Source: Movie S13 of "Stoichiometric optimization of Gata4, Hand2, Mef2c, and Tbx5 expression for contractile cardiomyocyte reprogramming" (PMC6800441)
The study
The authors use retroviruses to make mouse embryonic fibroblasts express the heart transcription factors Gata4 (G), Hand2 (H), Mef2c (M) and Tbx5 (T), aiming to turn them into cardiomyocyte-like cells. They compare vectors that give different relative amounts of the factors.

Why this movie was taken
It belongs to a set comparing three ways of delivering the factors. Here wild-type fibroblasts received two vectors together (M-G-T + H): one carrying Mef2c, Gata4 and Tbx5 linked in that order, and a separate one carrying Hand2. Cells were kept in induction medium with the TGF-β inhibitors A-83-01 and SB431542 and filmed live at day 18 after transduction, with a 10X objective according to the legend. The view is a single grey transmitted-light panel (it looks like phase contrast), with no fluorescent marker, so reprogrammed cells are not labelled. No clock or scale bar is printed and the frame interval is not given; many frames in the file are repeats.

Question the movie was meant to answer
Do any cells in this culture contract spontaneously, and if so, where and in what pattern?

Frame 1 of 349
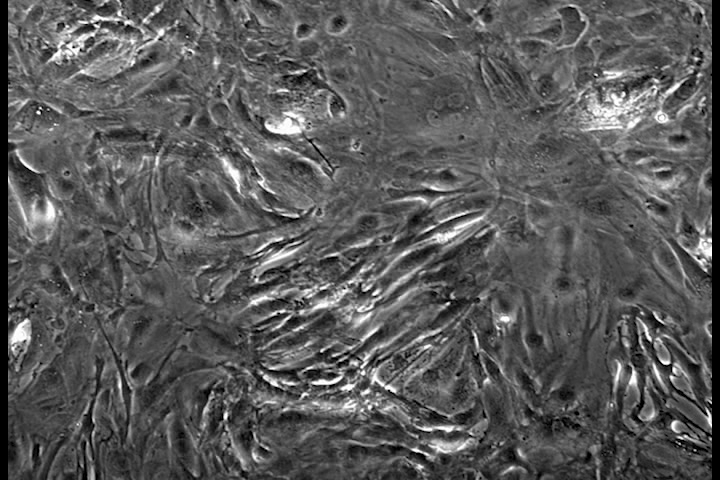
This is a crowded sheet of embryonic mouse fibroblasts 18 days after retroviruses brought in Mef2c, Gata4, Tbx5 and, separately, Hand2. In the heart, these transcription factors cooperate on genes for sarcomeres, ion channels and calcium handling. A cell that completes enough of that programme can depolarise by itself, release calcium from the sarcoplasmic reticulum, shorten as myosin pulls on actin, and relax as calcium is pumped back. Blocking TGF-β signalling is known to help by restraining the competing fibrotic, myofibroblast programme. Because Hand2 arrives on its own vector, individual cells probably carry different factor doses, so any beating may be patchy.

The culture is confluent and mixed. Long, thick, refractile spindle cells lie in parallel in a central bundle, and their tips converge on a region of very thin, broadly spread cells with faint nuclei and fine fibre-like striations. That arrangement suggests cells anchored to one another and under tension, so a contracting cell could tug passive neighbours. Neither shape identifies a cardiomyocyte: fibroblasts also align and build stress fibres, and sarcomeres cannot be resolved here. A single frame cannot show beating either. The test is whether some cells shorten and recoil rhythmically, and whether neighbours do so together.

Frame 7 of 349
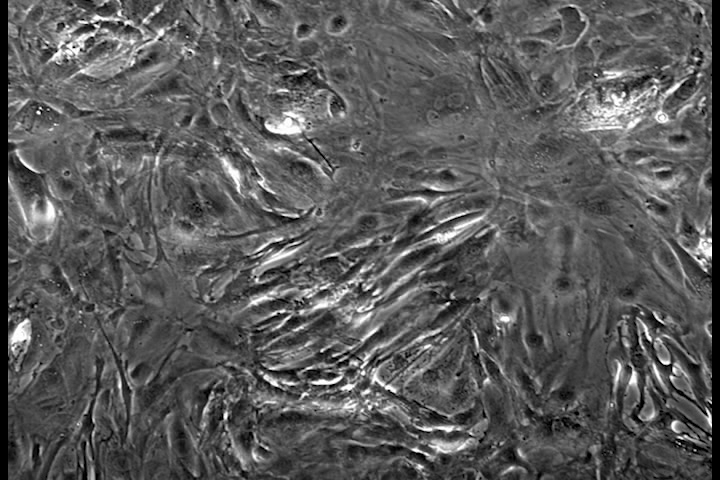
The culture is already beating, and in more than one place. Spindle cells in the half of the bundle away from the junction give a quick pull along the bundle's long axis and start to let go. Mid-bundle cells then begin a pull in the opposite direction, toward the junction, and a large refractile cluster far out on the flat-cell side starts to tighten. Each movement is small, but it is local and directed while neighbouring cells stay put, so it is not a drift of the field.

Fast, confined pulls along the cell axis are what calcium-driven myosin should produce in cells with aligned contractile fibres, and too abrupt for fibroblast remodelling. That the two parts of the bundle pull one after the other suggests separate cells on separate triggers. The spindle tips, the junction and the thin spread cells beyond it show no stroke of their own, so the force is probably absorbed within the bundle. Repetition is now the test of rhythm.

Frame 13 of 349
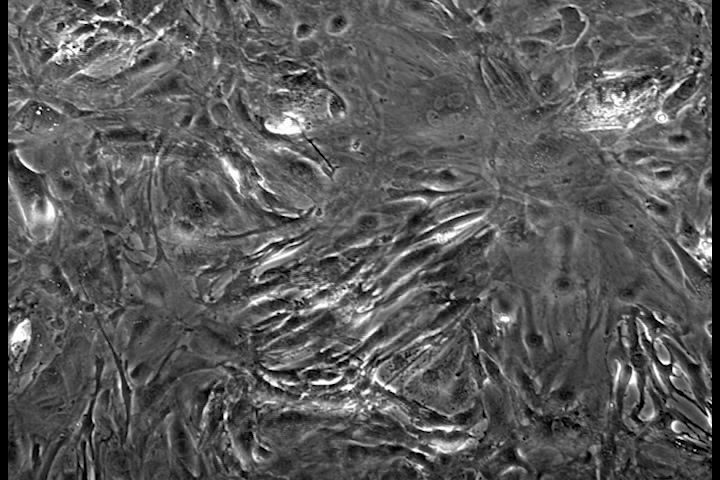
The first pulls have relaxed and others have taken over. The spindle cells that pulled at the start, in the bundle half away from the junction and then in mid-bundle, are back near their resting positions. The large refractile cluster reaches full shortening, joined by a granular cell next to a bright rounded body and by spindle cells on the bundle's lower flank, which pull toward the junction.

Shortening followed by recoil is the signature that was missing from a single pull: myosin lets go as calcium is cleared, and stretched attachments restore cell length. The refractile cluster moves as a piece, so its cells are probably coupled, electrically or mechanically. The bundle does not: one flank contracts just as another part rests. The flat cell beside the fan of slender processes stays still here, so beating is widespread but not universal.

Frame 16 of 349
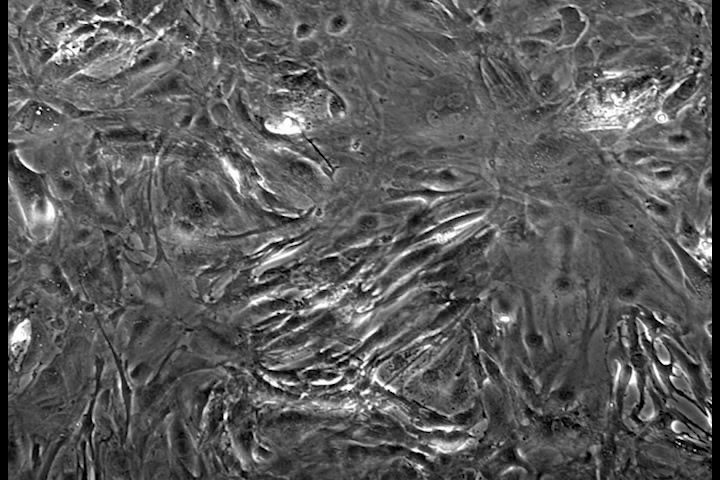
The beating passes to a new set of cells. The refractile cluster, the granular cell and the bundle's lower flank all lengthen again, while a bright granular cell on the far edge of the thin spread cells, the curved refractile cells bordering the flat cell and a group just beyond the bundle's lower end reach their own peaks. A clump of refractile cells past the striated flat cells is also held shortened.

Relaxation in one place coinciding with peak shortening in another argues that these cells are not driven by one pacemaker. Each focus probably depolarises by itself, with too little coupling through the intervening fibroblasts to align them. The thin cells beyond the junction keep their nuclei and granules in register; the faint differences there match a very slight sideways jitter of the whole field and do not mark a beat.

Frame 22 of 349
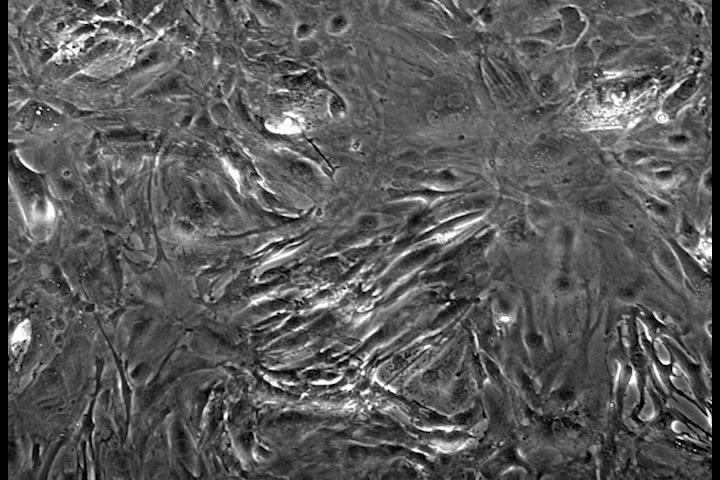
The mid-bundle spindle cells beat a second time, pulling toward the junction again after the full recoil seen earlier, so this focus has now shown shortening, return and repetition. At about the same time the group beyond the bundle's lower end also makes a second stroke. The bright granular cell on the far edge of the thin cells lets go completely, and the curved cells bordering the flat cell relax more slowly.

Repetition in the same place, along the same axis, is strong evidence for spontaneous beating and makes steady fibroblast tension a poor explanation for these cells. The long striations of the flat cells below the junction stay straight and show no clear stroke, as expected of stress fibres holding constant tension, although their proteins are not reported here. The refractile cluster and the flat cell beside the fan remain at rest.

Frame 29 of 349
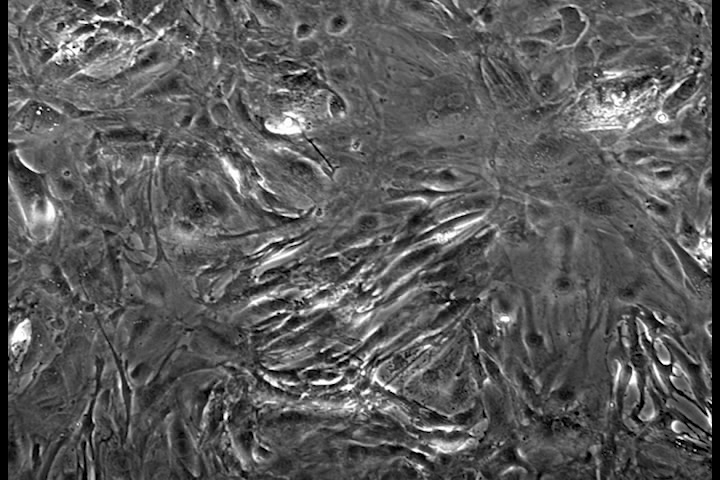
The bundle half away from the junction beats again, about twenty frames after its first pull, and has started to let go when the lower flank reaches its own second peak. The mid-bundle cells are meanwhile relaxed. Three parts of one aligned bundle are therefore contracting at different moments, so parallel alignment lets each pull act along the shared axis but does not make the cells fire together.

The granular cell next to the bright rounded body also makes a second stroke, and the refractile cluster starts tightening once more. The broad flat cell beside the bundle now joins in: its granular nuclear region moves toward the pale cytoplasm beside it, a convergence that fits the start of shortening, while the fan of slender processes stays anchored. Spindle tips and junction still do not follow, so none of these local pulls is passed on visibly to the thin cells.

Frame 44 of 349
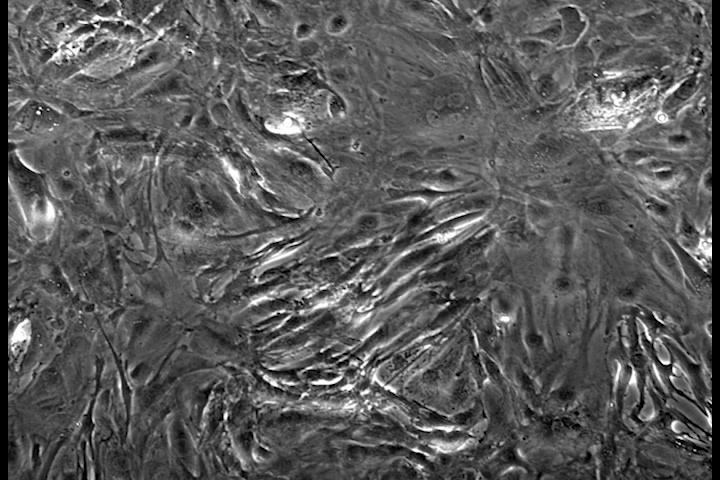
The flat cell beside the bundle completes a beat. Its nuclear region and the pale cytoplasm draw together, the cytoplasm brightens as it probably thickens, and by about ten frames after the peak everything is back in place. Myosin shortening the cell and then releasing as calcium falls explains this better than a tension adjustment, which would persist.

Many other foci also cycle. The refractile cluster finishes its second beat; the bright granular cell beyond the thin cells tightens slowly and then lets go abruptly; the mid-bundle cells pull for a third time and relax; and the bundle half away from the junction is starting its third pull as the interval ends. Periods already differ, with mid-bundle about every fifteen frames and the opposite half about every twenty. Unequal intrinsic rates are expected of separately reprogrammed cells with different ion channel and calcium-handling gene expression, though factor dose is not visible here.

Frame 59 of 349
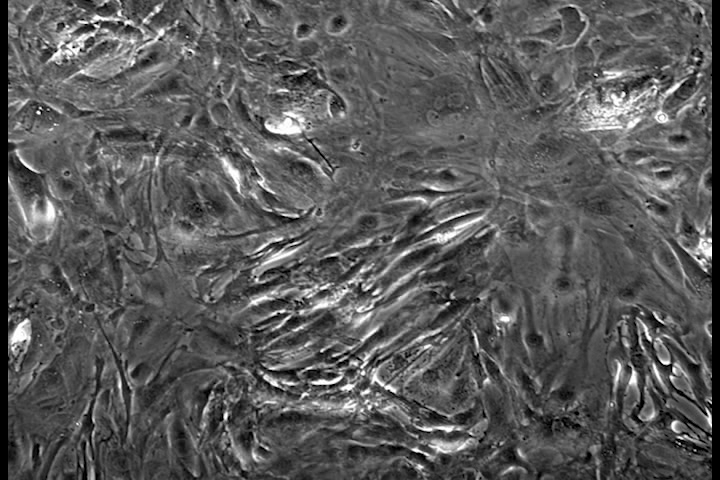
Beating continues in most of the foci, each in its own turn. The bundle half away from the junction and the lower flank contract together at the start and then relax; the granular cell next to the bright rounded body follows; the mid-bundle cells pull as the bright granular cell beyond the thin cells reaches its peak, and both let go. The clump past the striated flat cells makes a slower, longer stroke.

Two active cells are resting instead. The refractile cluster and the flat cell beside the fan stay at their relaxed positions through nearly the whole stretch, which shows that a still cell here can be a beating cell in diastole, with low cytosolic calcium and little myosin engaged. The cluster's pause is longer than the gap between its earlier beats, so its rhythm is irregular. The thin spread cells and the junction show no contraction of their own, consistent with unreprogrammed fibroblasts or cells without working sarcomeres.

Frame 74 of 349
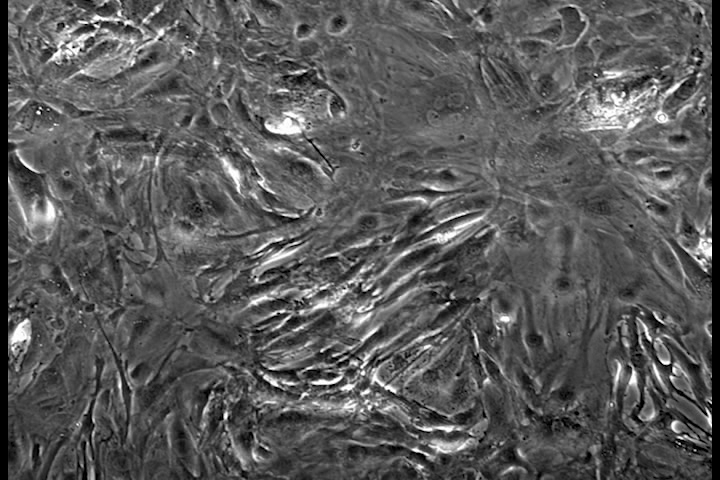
The refractile cluster ends its long pause with a strong beat, and the flat cell beside the bundle makes its second: the nuclear region again moves toward the pale cytoplasm, the cytoplasm brightens, and the cell then lengthens. This comes about thirty-five frames after its first, so the flat cell has a slow rhythm.

All three parts of the bundle also contract close together this time, the half away from the junction first and mid-bundle and lower flank just after. That could be a brief conduction through coupled cells, but the same parts fired at different times before, so independent rhythms drifting into step are more likely. Even with these pulls nearly coincident the spindle tips hold at the junction, so firm adhesions probably carry the load. The bright granular cell beyond the thin cells reaches a new peak at the end.

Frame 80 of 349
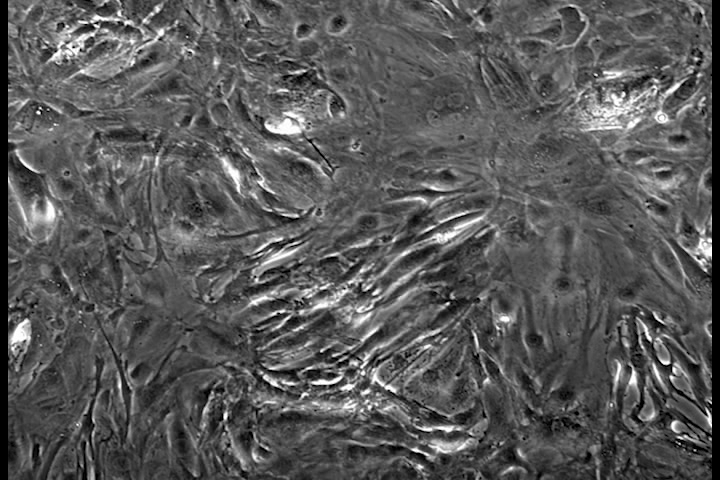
The bright granular cell on the far edge of the thin cells lets go abruptly, and the granular cell next to the bright rounded body contracts and starts to recoil within the same few frames. The curved refractile cells bordering the flat cell rise to a peak, the clump past the striated cells begins another slow stroke, and the mid-bundle cells start pulling again.

The contrast between an abrupt release in one cell and a slow rise in another suggests that these cells handle calcium or load differently, though images are renewed too seldom to measure either phase well. The thin spread cell beyond the junction makes no step of its own: its grainy nuclear region, which is faint and low in contrast, only follows the slight sideways jitter shared by the whole field. It therefore remains a passive or silent neighbour among cells that beat.

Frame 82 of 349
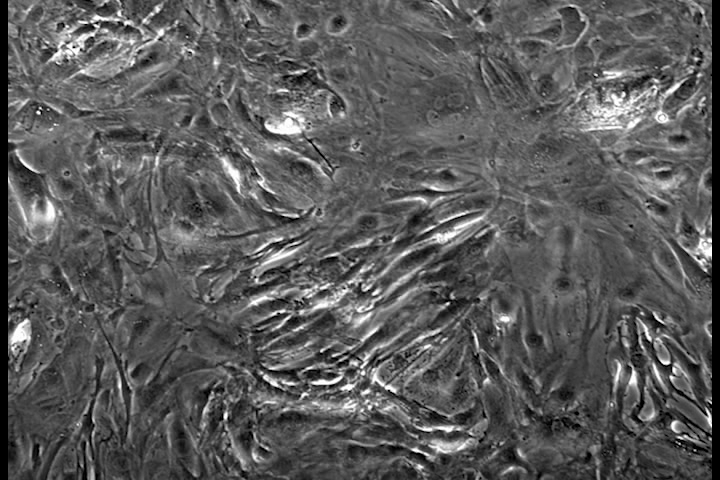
The refractile cluster and the bundle half away from the junction both contract, passing from near rest to close to full shortening between one image and the next. So rapid an onset is expected when a depolarisation triggers calcium release throughout the contractile part of a cell, and it is too abrupt for slow stress-fibre remodelling.

Other cells move the opposite way: the granular cell next to the bright rounded body finishes recoiling and the curved cells bordering the flat cell begin to relax, while the clump past the striated flat cells reaches its peak. Foci far apart can therefore coincide by chance while near neighbours are out of step. The flat cell itself is at rest, and the thin spread cells, spindle tips and junction show no pull of their own.

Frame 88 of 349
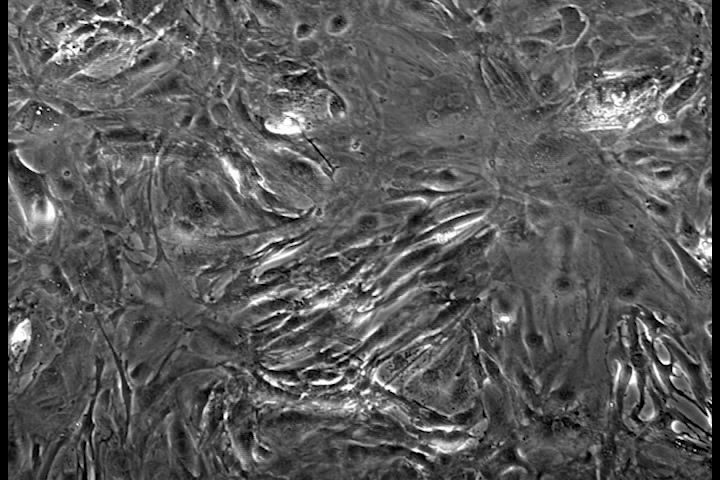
The bundle's lower flank makes a sharp pull toward the junction, while the half away from the junction stays shortened and the mid-bundle cells relax. The refractile cluster holds its contraction through most of the interval and then begins to let go. Within the bundle, contracting cells thus lie against relaxing ones, so each active spindle cell probably stretches its neighbours, and those neighbours help restore it afterwards.

The flat cell beside the bundle is quiet. Its nuclear region, pale cytoplasm and fan of slender processes keep their resting spacing, which is no evidence against a focus there, since this cell has already beaten twice with long pauses between. The thin cell beyond the junction also stays still, but it has shown no beat at any point so far, so the two kinds of stillness mean different things.

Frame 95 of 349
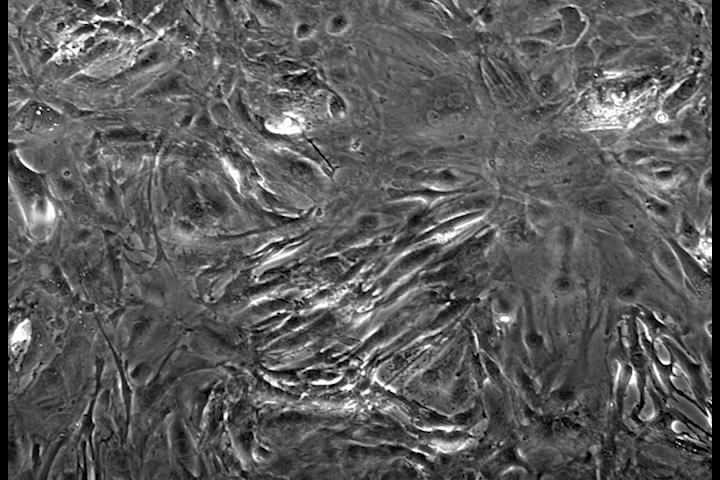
The contractions of the last interval relax together in several places: the refractile cluster, the bundle half away from the junction and the lower flank all return to rest. As they do, the granular cell next to the bright rounded body contracts, the bright granular cell beyond the thin cells tightens toward another peak, and the mid-bundle cells are just starting to pull.

Complete recoil without visible remodelling means that each beat is mechanically reversible: calcium removal ends the pull, and elastic fibres and stretched neighbours return the cell to the same length. The sustained, stepwise tightening of the bright granular cell has now recurred several times at about nineteen-frame spacing, which makes it one of the more regular foci. The thin spread cells beyond the spindle tips show only faint texture differences with no stroke.

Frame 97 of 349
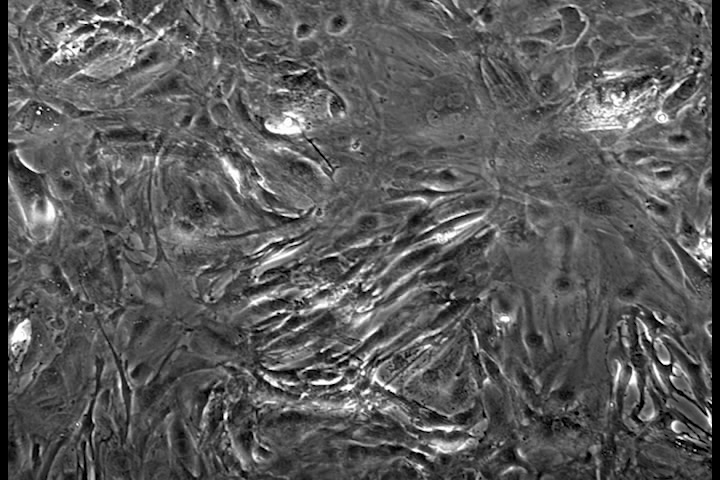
Two foci swap phase in a single step. The bright granular cell beyond the thin cells drops from full shortening to rest, while the mid-bundle spindle cells go to the peak of a new pull toward the junction. The granular cell next to the bright rounded body is also recoiling, and the bundle half away from the junction has started its next contraction, so its earlier timing of roughly twenty frames is holding.

These opposite changes in the same moment rule out a shared focus change as the main cause, because a focus shift would affect cells together. They fit separate pacemaking in separate cells. The nuclear region of the flat cell beside the bundle has shifted slightly toward its pale cytoplasm, which is how its two earlier beats began. The thin spread cells do not move with any of this.

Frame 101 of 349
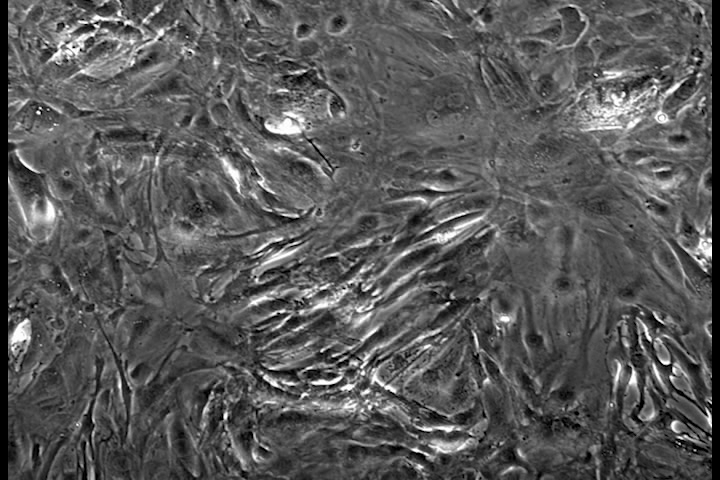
The flat cell beside the bundle is contracting for a third time. Its granular nuclear region moves farther toward the pale cytoplasm, away from the fan of slender processes, while the fan stays anchored. The same inward movement opened its earlier beats, spaced by about thirty-five frames, so this is a repeat of a slow rhythm and not an isolated shift.

The refractile cluster also begins a new contraction and the bundle half away from the junction approaches its peak, while the mid-bundle cells let go. The cluster and the flat cell, though well separated, have again started close together, as they did on the flat cell's two earlier beats. That might reflect a weak electrical link, but the cluster has also beaten once without the flat cell, so coincidence remains open.

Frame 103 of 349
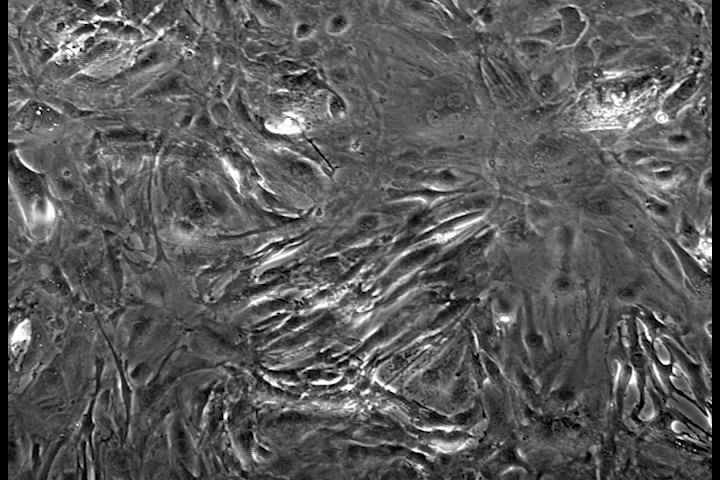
The flat cell beside the bundle stays in its contraction. Its pale cytoplasm is brightening, probably because the cell thickens as it shortens, and the nuclear region remains displaced toward it while the fan of slender processes and the curved refractile cells hold still. The refractile cluster is tightening in parallel, and part of the bundle and the group beyond its lower end are beginning to pull.

The fine horizontal striping comes from two successive images interleaved in one frame, so it marks a change between them but adds no evidence about how fast the cell moved. The case for a beat rests instead on the nuclear region and cytoplasm drawing together as they did before, and on the earlier recoils of this same cell to its resting length.

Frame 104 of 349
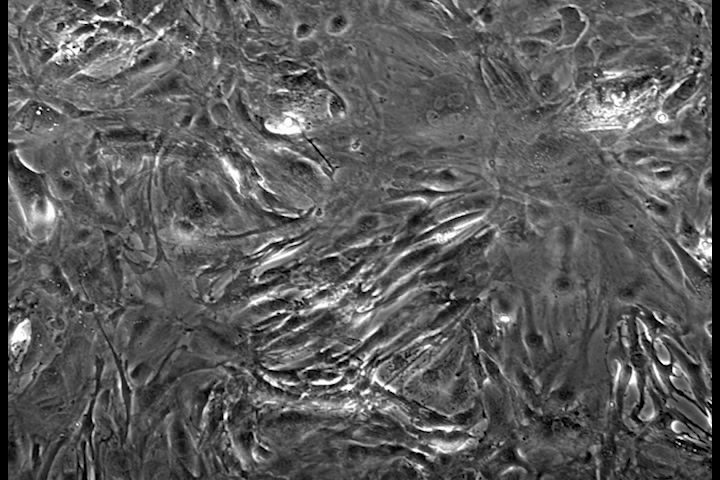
The flat cell beside the bundle is passing through the peak of its third beat. The pale cytoplasm is at its brightest and now slides toward the fan, but the nuclear region is already moving back from its farthest displacement, so different parts of the cell reach their extremes at different moments. A contraction that starts near the nucleus and then draws on the outer cytoplasm would look like this; so would stiffer attachment on one side.

The refractile cluster is also at peak shortening, the group beyond the bundle's lower end makes a strong pull, and the bundle half away from the junction is just past its peak. Several cells are thus near systole together, but the granular cells farther off are at rest, so there is still no beat of the whole sheet.

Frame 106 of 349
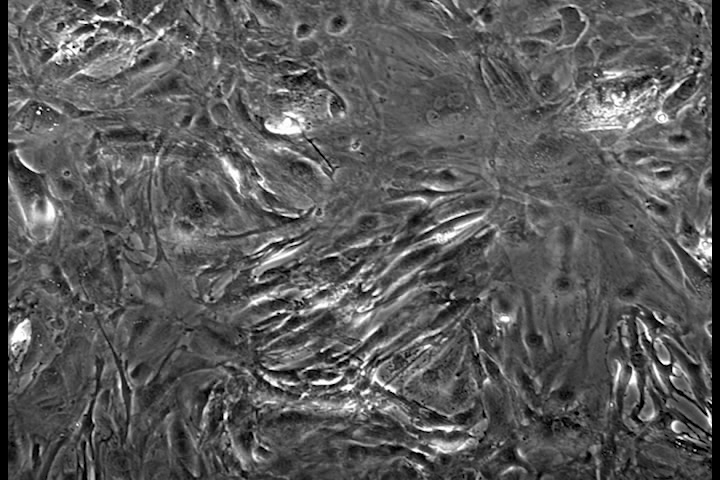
The flat cell beside the bundle is recoiling. The brightening of its pale cytoplasm falls by about half and its nuclear region is nearly home, while the outer cytoplasm is the last part still displaced. This fits relaxation, with calcium being pumped back and stretched attachments pulling the cell to length, and it argues against a one-step tension adjustment that holds.

The bundle is active too. Its lower flank makes a sharp pull while the half away from the junction relaxes, and the refractile cluster and the group beyond the lower end also let go. The flat cell's return and the flank's pull at the same moment are probably unrelated, since the cells have different rhythms. Spindle tips and junction remain fixed.

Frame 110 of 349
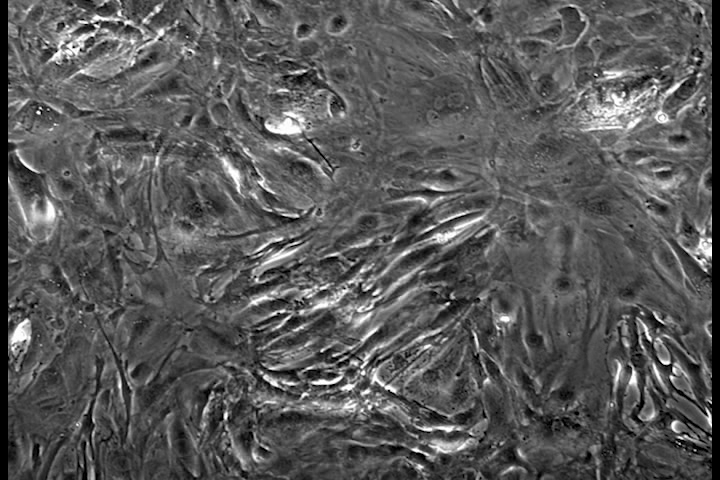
The flat cell beside the bundle has finished relaxing. Its nuclear region, dark patch and pale cytoplasm are back at their resting positions, and the cytoplasm has lost its extra brightness, so this third contraction ends in full recoil as the others did. Shortening, relaxation and repetition together identify it as a spontaneously beating cell, slower than those in the bundle.

The refractile cluster and the bundle's lower flank are also lengthening, while the bright granular cell beyond the thin cells climbs toward another peak and the granular cell next to the bright rounded body starts a new stroke. The handover continues the pattern of local, unsynchronised beats. In the flat cell, calcium removal and elastic recoil appear good enough to restore length well before its next beat is due.

